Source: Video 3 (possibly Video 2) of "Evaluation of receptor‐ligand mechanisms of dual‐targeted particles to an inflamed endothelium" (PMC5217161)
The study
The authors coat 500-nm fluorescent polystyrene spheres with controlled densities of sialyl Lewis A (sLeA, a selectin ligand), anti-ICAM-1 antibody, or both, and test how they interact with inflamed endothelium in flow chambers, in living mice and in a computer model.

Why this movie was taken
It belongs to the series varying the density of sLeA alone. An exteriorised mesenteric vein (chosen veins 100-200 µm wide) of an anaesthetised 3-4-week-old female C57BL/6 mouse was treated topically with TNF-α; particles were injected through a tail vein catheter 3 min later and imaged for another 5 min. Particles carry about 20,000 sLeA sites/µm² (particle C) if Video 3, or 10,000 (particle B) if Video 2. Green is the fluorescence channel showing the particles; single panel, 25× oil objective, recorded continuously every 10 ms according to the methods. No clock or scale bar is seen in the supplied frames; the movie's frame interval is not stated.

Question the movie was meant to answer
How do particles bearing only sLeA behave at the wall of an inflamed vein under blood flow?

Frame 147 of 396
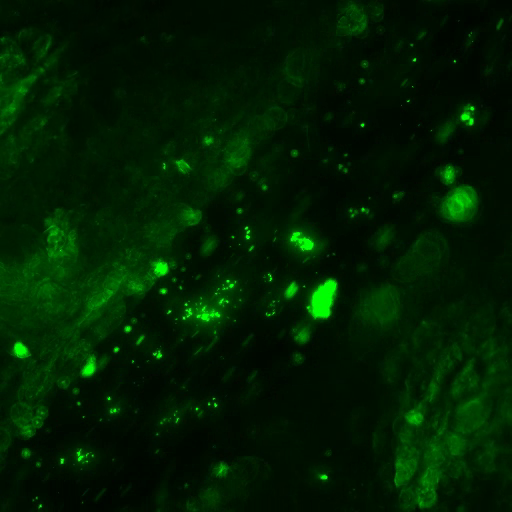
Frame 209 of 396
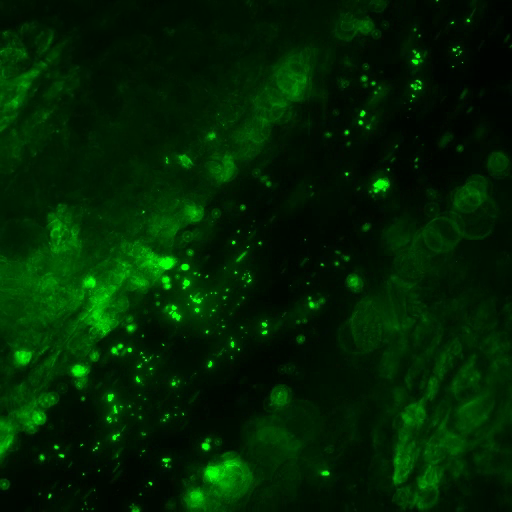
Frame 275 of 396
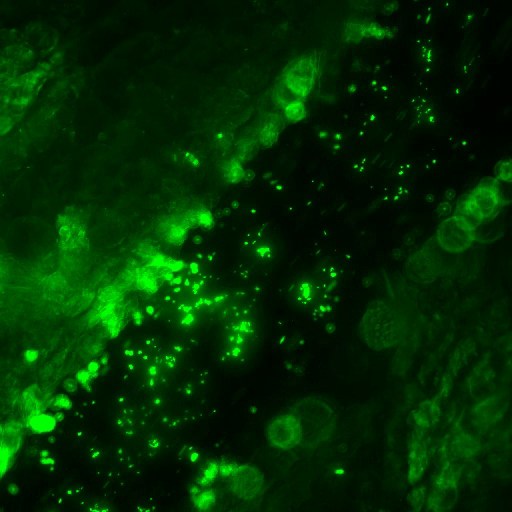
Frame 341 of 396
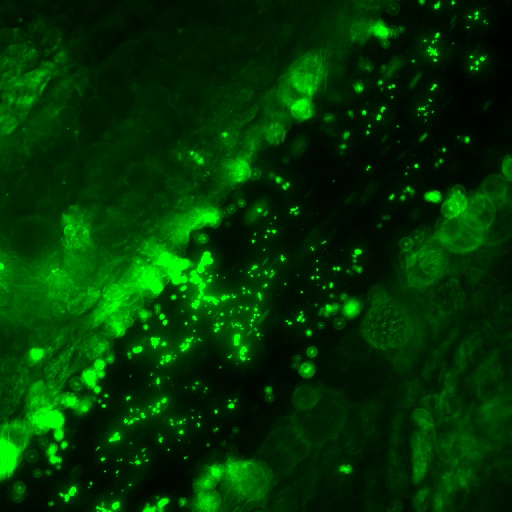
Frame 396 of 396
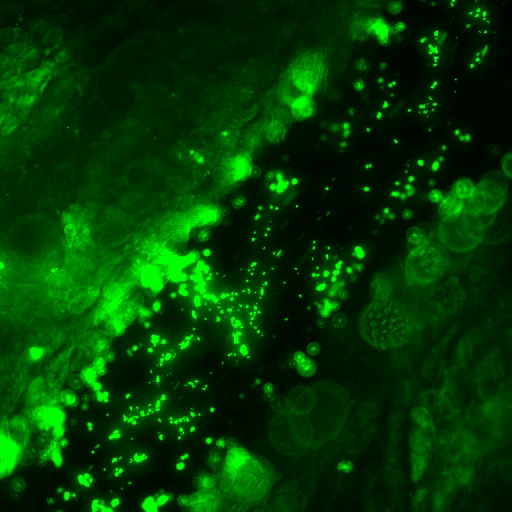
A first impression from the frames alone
Held particles form rows and branches rather than a random scatter. Seen: from about frame 226 spots beside the bright margin line up into a short row, which grows into a branched figure that keeps its arrangement from frame 341 to 396. Other short rows lie roughly along the vein axis at frames 328-396, while part of the branched group runs obliquely to it. Known: endothelial storage granules release P-selectin together with von Willebrand factor, which can form long strings on the endothelium under flow; in other systems leukocytes often adhere near endothelial junctions. Inference: axial rows could mark strings or rolling particles queued behind held ones, while oblique branches could follow cell borders or platelet-decorated strands. The particles may be mapping a pre-existing adhesive pattern on the wall.

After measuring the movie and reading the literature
Held particles form clumps, not proven rows
In two movies of inflamed mouse veins, particles held on the wall sit closer together than chance, in clumps that are sometimes elongated, but straight rows were not shown and what causes the clumps was not tested.

Particles carrying a selectin ligand accumulate on the wall of an inflamed mouse vein. The first reader saw rows and branches and suggested that they map an adhesive pattern already on the wall. The row claim fails its direct tests, and the cause cannot be tested in a one-colour movie. What remains is clumping.

Straight rows first. At the last frames, 225 held spots have no more collinear triples (p=0.27) or axial pairs (p=0.18) than spots scattered with the same local density. A nearest-neighbour version is not significant in 6 of 6 settings here and 6 of 6 in video 5, yet readily finds synthetic rows. One beaded line is visible at frames 228-248, picked by eye.

Clumping is real in 2 of 2 movies tested. Here 173 pairs lie within 8 pixels against 110-119 expected; for particle I in video 5, 193 against 115-131. There is no clear excess within 5 pixels here. Clumps are longer than randomly grown ones in 3 of 6 settings in each movie, so elongation depends on frame and linking distance. The other three particle movies and the IgG control were not tested: too few spots are held, judged by eye.

The late layout is stable: 74% of final sites were present by frame 344, against 17% by chance. Only 20% were present by 284, near the 15% control. Continuity with the earlier row is not shown, though registration error contributes.

How clumps form is inferred. Strictly defined new arrivals lie nearer to held spots than chance in late video 5 (56% of 163 against 43%) and weakly here (58% of 60 against 44% after frame 300; 45% of 135 against 37% overall). Upstream queuing is not supported. Group arrival is not excluded: new spots pair at chance in early video 5 and near it here, but at 8% against 4% in late video 5. Earlier, groups of spots travel together and change shape, as particles on a rolling cell or in an aggregate might, but no cell is visible.

I put about 50% on local seeding by patchy wall adhesion, adherent cells or held particles, without separating them. Cell borders and von Willebrand strings stay possible and untested.

The source paper, the only paper opened, plots counts and velocities. Its Figures 2A and 4B show clumps without analysing them, and its supplement models no particle-particle capture. What is added is a measurement of clumping in two movies and a negative result for rows.

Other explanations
1. Arrest along endothelial borders (about 15%, inferred). For: oblique groups. Against: no closed outlines seen. Untested, no label.
2. Von Willebrand factor or platelet strings (about 10%, inferred). For: one beaded line; elongation in some settings. Against: row tests negative; early sites largely not the final ones. Untested, no label.
3. Rolling particles queued behind held ones (about 5%). Predicts upstream additions. Strict counts downstream/upstream/lateral: main 212-396, 24/29/23; main 300-396, 17/12/14; s005 early 14/6/8; s005 late 43/21/43. Not supported; a downstream excess fits secondary capture or creep.
4. Saturation, blob merging and visual grouping (about 10% for the whole effect). Could create the branched look; does not readily explain the 8-12 px pair excess.
About 10% is left for causes not listed, such as preformed aggregates landing as units.

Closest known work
PMC5217161 (source; the only paper opened, passages and figures): same movies; clumps visible in Figures 2A and 4B. What is left as new is only the measurement of clumping and the negative row tests.
Seen only as search openings, not opened: PMC7548125 (clustered endothelial receptor arrays aid leukocyte rolling; no particles), PMC10144907 (particles divert neutrophil-platelet aggregates; no layout of held particles seen in the opening), PMC11584422 (review: von Willebrand strings recruit platelets and leukocytes).
Secondary capture and strings of rolling leukocytes are established knowledge. Six searches returned no paper measuring layout of held targeted particles, but this is a limited search.

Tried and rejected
Whole-frame registration replaced by local registration; s005 was not registered. The looser arrival test (68% vs 41% within 7 px) counted creeping particles as new; the strict test gave a smaller effect. Mobile pairing rejected because the IgG control was higher than the test movie. Row claim rejected on direct tests. One script failed, one call was empty. Frame interval and pixel size unknown, so no speeds or micrometre sizes claimed. Two last paper reads were refused at the call limit; no further test can be run.

